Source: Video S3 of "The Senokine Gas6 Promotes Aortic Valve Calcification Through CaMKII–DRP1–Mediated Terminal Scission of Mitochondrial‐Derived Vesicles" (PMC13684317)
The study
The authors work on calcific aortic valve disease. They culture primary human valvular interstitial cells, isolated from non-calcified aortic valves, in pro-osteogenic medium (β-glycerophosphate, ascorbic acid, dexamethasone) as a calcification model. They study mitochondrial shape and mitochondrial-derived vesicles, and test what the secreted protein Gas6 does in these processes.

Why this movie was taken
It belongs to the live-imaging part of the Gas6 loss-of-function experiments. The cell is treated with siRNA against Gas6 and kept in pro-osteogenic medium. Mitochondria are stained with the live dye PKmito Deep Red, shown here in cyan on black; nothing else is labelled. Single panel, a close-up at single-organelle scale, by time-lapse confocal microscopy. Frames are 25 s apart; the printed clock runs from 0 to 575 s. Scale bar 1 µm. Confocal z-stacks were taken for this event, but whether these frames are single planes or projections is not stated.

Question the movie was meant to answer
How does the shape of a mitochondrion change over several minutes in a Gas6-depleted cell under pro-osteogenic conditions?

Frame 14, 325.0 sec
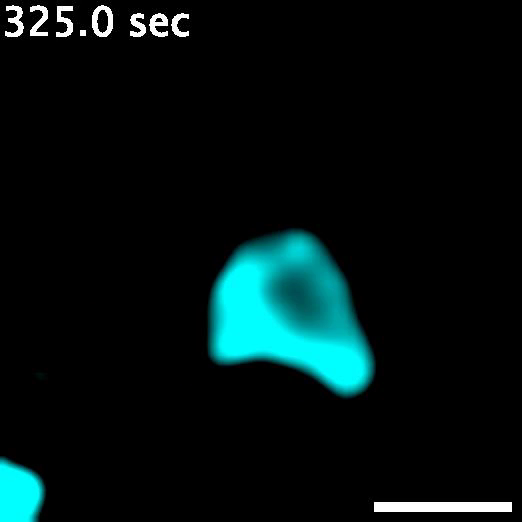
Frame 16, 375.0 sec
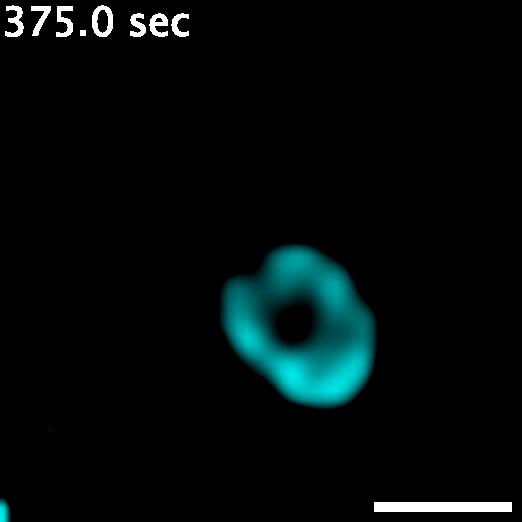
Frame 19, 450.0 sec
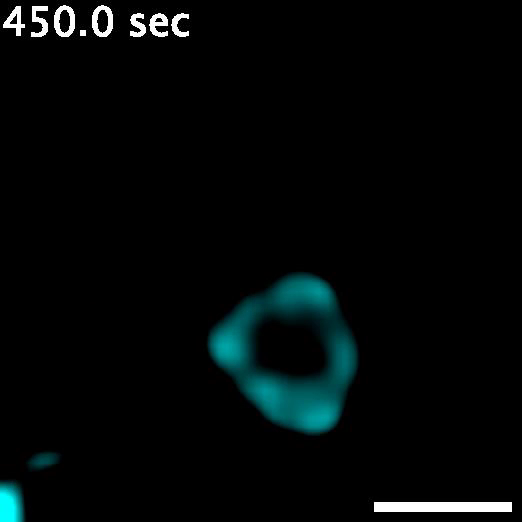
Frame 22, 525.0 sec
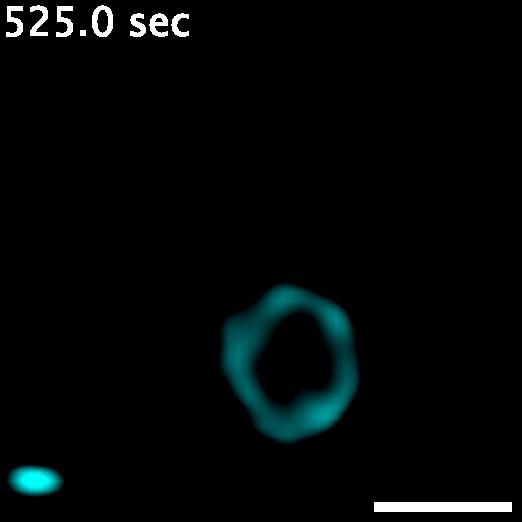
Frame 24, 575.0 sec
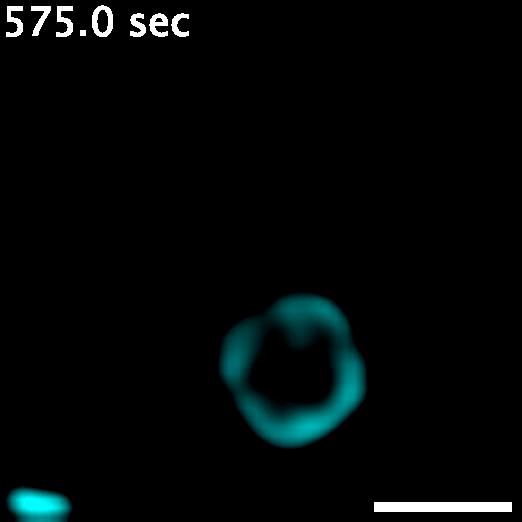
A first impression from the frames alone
The ring loses most of its PKmito signal while its neighbour stays bright. Seen: near-saturated stain at 300-325 s falls strongly by 375 s and remains low to 575 s, while visible parts of the neighbour stay near saturation. Known: accumulation of such dyes generally depends on membrane potential. Inference: the ring may be partly depolarising as it forms or afterwards. Thinner walls, loss of focus and bleaching masked by the neighbour's saturation are alternatives. The order matters because the shape change begins while the stain is still strong, so detectable dye loss did not clearly precede it.

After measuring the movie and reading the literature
Ring mitochondrion dims; neighbour gives no control
In one movie, a mitochondrion that rounds up into a ring gets dimmer on screen, starting before the ring forms, but the neighbour is mostly outside the picture and cannot serve as a comparison, so bleaching or loss of focus cannot be told apart from loss of membrane potential.

The tests that would decide the cause, a summed raw z-stack and a potential-independent matrix marker, cannot be run on these files. What follows separates what is seen from what is guessed, for one mitochondrion in one movie.

Mitochondria that curl or collapse into rings are often taken as stressed, and cationic dyes leave a mitochondrion that loses its membrane potential. A ring that faded beside a steady neighbour would suggest that this organelle was depolarising. 

Seen: the focal mitochondrion fades. Its displayed signal drops 76% between 325 and 575 s and 84% by 625 s. The fading starts earlier than the first reader thought, because saturation hid it: the saturated share falls from about 0.7 to 0.34 by 275 s and the saturated core narrows, before the disc at 325 s and the hole at 375 s. Yet the first frame is equally weak and brightens within 25 s, and late frames swing about twofold with gaps opening and closing in the ring.

Not confirmed: the steady neighbour. After 325 s only a sliver is in the picture; 5 of 12 frames still have saturated pixels and 7 do not. It may be dimming or merely leaving the crop. It cannot serve as a control either way.

Three of four other movies also fade with no ring forming, so some loss is general. Against that, the ring here fades faster than donuts in S5 and S9, buds in S9 hold while their donut dims, and the saturated S6 field does not fall. The 3D surface of the same event shrinks only 12% in outline while the displayed ring shrinks 48%, and is smaller than the 2D outline early but larger late. A single fixed threshold on the same projected signal cannot give this: either the surface threshold adapts, which leaves dye loss possible, or the 2D movie misses part of the ring.

Inferred: mostly technical dimming, about 0.55; real depolarisation, spontaneous or light-induced, about 0.25. The dye's loading depends on potential, and uncoupled mitochondria become thin-centred ring-like spheroids within minutes, the nearest known result. But a sister dye is not recommended for real-time potential and this one is bleach-prone. All that remains new is fading before ring formation in one organelle, without an added uncoupler.

The source text passages I read treat shape and budding only. Figure 4D could not be opened, so it may show more. I classify the neighbour contrast as a cropping and saturation artefact; the cause of the fading itself is undetermined.

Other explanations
1. Real partial depolarisation, spontaneous or light-induced: about 0.25. FOR: PK Mito loading depends on potential (PMC8161535); fading precedes the disc; the thin-centred disc (f14-f15) resembles uncoupled mitochondria (PMC5762872); the loss exceeds that in other movies. AGAINST: sister dye PKMO not recommended for real-time potential; no second marker; 2x swings; f1 equally weak and brightens in 25 s.
2. Same dye spread over more membrane or volume as the tube becomes a disc: about 0.1. FOR: V-to-disc step coincides with the f13-f16 fall; fitted sigma rises from 8.7 px to 18-21 px (f16-f17). AGAINST: displayed area then shrinks 16,502 to 8,112 px while the mean still falls. Clipping at 0 and 255 prevents a conservation test.
3. Per-frame display rescaling: about 0.05; not excluded, no calibration.
4. Ring-specific loss against a demonstrably steady neighbour, as first written: about 0.05; the neighbour in view cannot support it.

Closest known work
Nearest, PMC5762872 (opened at passages): CCCP depolarises within seconds, then tubes become ring-like indented spheroids with a thin centre within minutes, mostly by expansion rather than end-to-end fusion. Same: tube to disc/ring time course, dark centre. Differs: uncoupler added, potential measured separately; here no uncoupler and gradual fading. What is left as new: only fading before ring formation in one untreated-by-uncoupler mitochondrion, cause unknown.
PMC8161535 (opened at passages): PK Mito dye accumulation depends on potential. Same dye; no ring formation in the passages read.
PMC9907107 (opened at passages): PKMO only slowly and partly released by FCCP, not a real-time potential reporter; PKMDR bleach-prone; very bright cells occasionally depolarise during imaging.
PMC10624822 (opened at passages): donut mitochondria with low TMRE in aged worm germline/embryos. Same association; no single organelle followed in the passages read.
PMC4247758 (title and opening only): mitochondrial spheroids; not opened.

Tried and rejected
Neighbour as bleaching reference: rejected, mostly out of crop, saturated in 5 of 12 late frames and not in 7. Clipped-Gaussian peak estimates (about 1,300-3,300 in f2-f8; 380-410 in f12-f13): used only for order, model-dependent, and fail for the disc (sigma 35-50 px at f14-f15). f10 includes a second object in that fit. Area-by-threshold tracking returned zeros when the contour met the crop-edge filter, so those frames were set aside. First S4 script failed, redone with bar ratio 294/137. S4-S3 matching is good to f18 (IoU 0.88-0.92) but about 0.8 late and then often prefers the wrong frame, so late frame identity rests on order. S6 parent saturated. Searches in checks found nothing closer; flicker papers not opened.

